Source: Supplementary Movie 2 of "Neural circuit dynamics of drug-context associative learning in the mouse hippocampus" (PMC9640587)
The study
The authors use a head-mounted one-photon miscroscope (miniscope), looking through a GRIN lens implanted above hippocampal CA1, to image calcium activity in freely moving mice over days of a conditioned place preference task in a two-compartment box.

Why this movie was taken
It is a methods check on image registration between recording sessions. The mouse is Ai94;Camk2a-tTA;Camk2a-Cre, expressing the calcium sensor GCaMP6s in CA1 pyramidal neurons (greyscale, brighter is more fluorescence). Each frame is not a moment in time but the maximum intensity projection of one whole session. Left panel: projection before alignment ("MAX unaligned"). Right panel: the same projection after rigid x-y translation ("MAX aligned"). Labels name the session, from Pre-baseline (day 1) in the first frame to Test 2 (six days after conditioning ended) in the last; there are four frames. Which treatment group this example mouse belongs to is not stated. No scale bar or clock.

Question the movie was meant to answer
How does the position of the imaged field compare from session to session, before and after alignment?

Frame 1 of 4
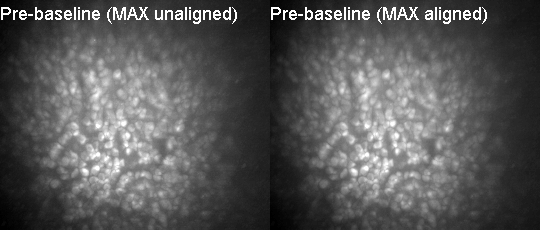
CA1 pyramidal neurons, packed into the thin cell-body layer of the hippocampus, are seen here from above as a dense mosaic of rounded somata. They receive input from CA3 and entorhinal cortex, and many fire at particular places, so different groups of neurons are active in the two compartments of the box. When a neuron fires, calcium enters through voltage-gated channels and binds GCaMP6s, which brightens and fades over roughly a second or more. The study asks how these ensembles change as a context becomes linked to a drug, which requires recognising the same neurons across days.

At Pre-baseline, before conditioning, the layer is well labelled, with hundreds of somata resolved. Several have a bright rim and dimmer centre, as expected if the sensor is largely excluded from the nucleus. The darker gaps and channels between cells are probably blood vessels, which absorb light, or patches of unlabelled tissue; they make useful landmarks. Because each point keeps its session maximum, bright cells combine sensor level, focus and peak calcium, and need not have been active together. The dim margins probably reflect lens falloff and focus rather than silent neurons. Both panels show the same cell pattern in nearly the same position, giving a starting map for later sessions.

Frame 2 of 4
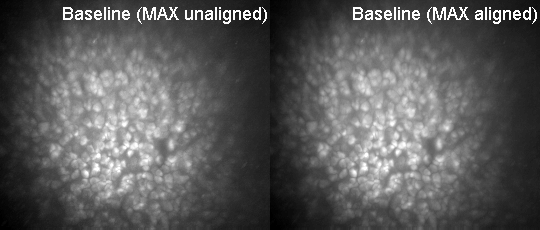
The same CA1 pyramidal layer is back under the lens at Baseline, presumably still before conditioning, and its tissue has barely moved. Even before alignment, the dark gap, the bright soma beside it and the curved row of cells below return to within less than a soma's width of their earlier places, so translation has little to correct. A dark channel running from the gap is now clearer, which supports the blood-vessel reading.

The neurons' relative brightness has changed more than their positions. Cells beside the gap stand out more, and toward the top broad, rounded profiles replace several compact bright somata, while many bright cells lower down persist. Different neurons probably reached high calcium in this session; CA1 ensembles are known to turn over between days even in familiar places. A slight change in focal depth would also alter apparent size and sharpness, and x-y translation cannot correct that, so these projections alone cannot separate the two.

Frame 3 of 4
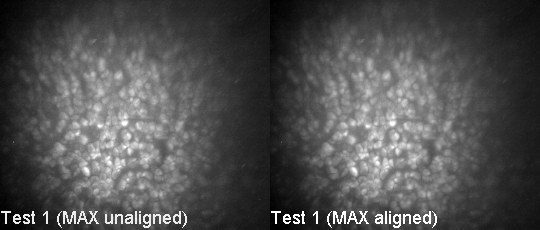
By Test 1, after conditioning, the CA1 layer still holds the same neurons in the same arrangement: the gap, the curved row of somata and individual cells around them return to within about a tenth of a soma of their Baseline places even before alignment. Mature pyramidal neurons do not migrate, so a stable layout is expected if the lens stays fixed over the tissue.

The field as a whole is about a tenth dimmer, and against it peak fluorescence is redistributed. An elongated soma in the lower field has brightened, and one at the lower edge, barely distinguishable before, now stands out. The compact soma near the centre has simply held the peak it had in both earlier sessions while its surroundings dimmed, whereas the cells beside the gap and the broad profiles higher up have fallen. Different calcium peaks probably contribute, but so does a change in the imaged plane: cells toward the upper margin are more smeared outward, and the whole cell pattern has shrunk by roughly 1.5%, which points to a small change in focal depth or tilt rather than to moving neurons. One projection cannot assign these differences to drug-context learning, especially with the treatment unknown.

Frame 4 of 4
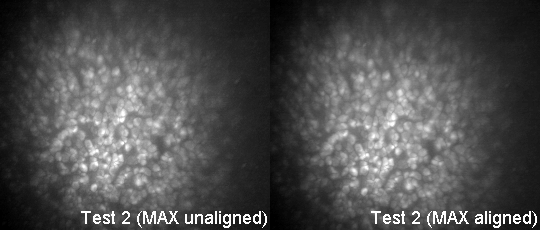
Six days after conditioning ended, the same CA1 neurons can still be recognised by their neighbours, so the tissue under the lens has kept its architecture. At Test 2 the central bright somata, the elongated cell and the curved channel have all shifted together by roughly half a soma's width or slightly more before alignment. This points to a small displacement of the miniscope relative to the brain, not to cell movement, and the translation brings them back almost exactly to their Test 1 positions.

Peak fluorescence has again been redistributed. An arc of somata beside a dark gap, already bright at its ends but interrupted midway at Test 1, now shines as a continuous chain because its middle cells have brightened. The soma above the central bright cell has risen again to form a bright pair with it. The lower-edge soma that emerged at Test 1 is now among the most prominent, and another below the curved row has brightened, while the elongated cell stands out less. These neurons probably reached higher calcium peaks, though the arc could also have come into better focus. Stable positions make cell matching feasible, but these projections alone cannot show drug-context memory.

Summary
CA1 pyramidal neurons form a dense cell-body layer beneath the GRIN lens. Firing admits calcium, which GCaMP6s reports, and different subsets fire as the mouse moves between contexts. Each frame keeps every point's brightest value from one session, so the movie shows which cells shone, but not when or where in the box. In the paper's Movie 3, which matches this field, only scattered cells flash at any moment over an almost featureless resting field, so the dense mosaic is largely an accumulation of transients.

From Pre-baseline (day 1) through Baseline and Test 1 to Test 2, six days after conditioning ended, the layer kept its architecture. The same gaps and many of the same somata recur, as expected of non-migrating neurons under a fixed implant. The gap beside the bright cells is also a fixed dark streak in Movie 3's resting frames, so it is probably a vessel.

Peak brightness changed more. Broad profiles stood out in the upper field at Baseline; at Test 1 the field was about a tenth dimmer, an elongated soma brightened and a central one held its peak; at Test 2 an arc of somata and a central pair were prominent. One lower-edge soma, barely visible before conditioning, rose at Test 1 and again at Test 2. Changed activity, focus or tilt could each contribute.

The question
The movie answers clearly for overall position, in this one mouse. Before alignment, Pre-baseline, Baseline and Test 1 differ by about a fifth of a soma or less. Test 2 is displaced from the others by roughly 0.6 to 0.7 of a soma. After alignment the average remaining offset is only a few hundredths of a soma, so translation does its job.

It answers only partly for cell-by-cell registration. Between Baseline and Test 1 the cell pattern shrinks by roughly 1.5%, and by Test 2 by about 2%, leaving local offsets of about a fifth of a soma, or slightly more, toward the field edge. Together with outward-smeared cells at the upper margin, this suggests a change in focal depth or tilt that x-y translation cannot correct. Such offsets are small beside a cell, but a change of depth can swap which overlapping neurons are seen, and the frames give no matched-cell identities.

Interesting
First, the arc of somata stays bright at its ends through all four sessions, while its middle is dimmest at Test 1 and brightest at Test 2, when the chain looks most continuous. A few neurons may have become more active, or the focal plane may have shifted. I am confident of the change, but not its cause; calcium traces from matched cells and a focal series would separate these.

Second, a few cells outshine their neighbours at Test 1. The central one merely kept its earlier peak while the field dimmed; the elongated one gained. In Movie 3 neither rests brighter than its surroundings and both flash strongly in some sessions, so transients explain their prominence better than constantly bright sensor. Confidence in a learning-related meaning is low; compare event rates with position and treatment.

Third, some somata look ring-like and others filled. Filled cells may have sensor in the nucleus, which in cultured neurons accompanies overexpression and altered calcium signalling (PMC5904127), or may simply be blurred by out-of-focus light. Confidence is low; two-photon stacks or histology with a nuclear stain would test it.

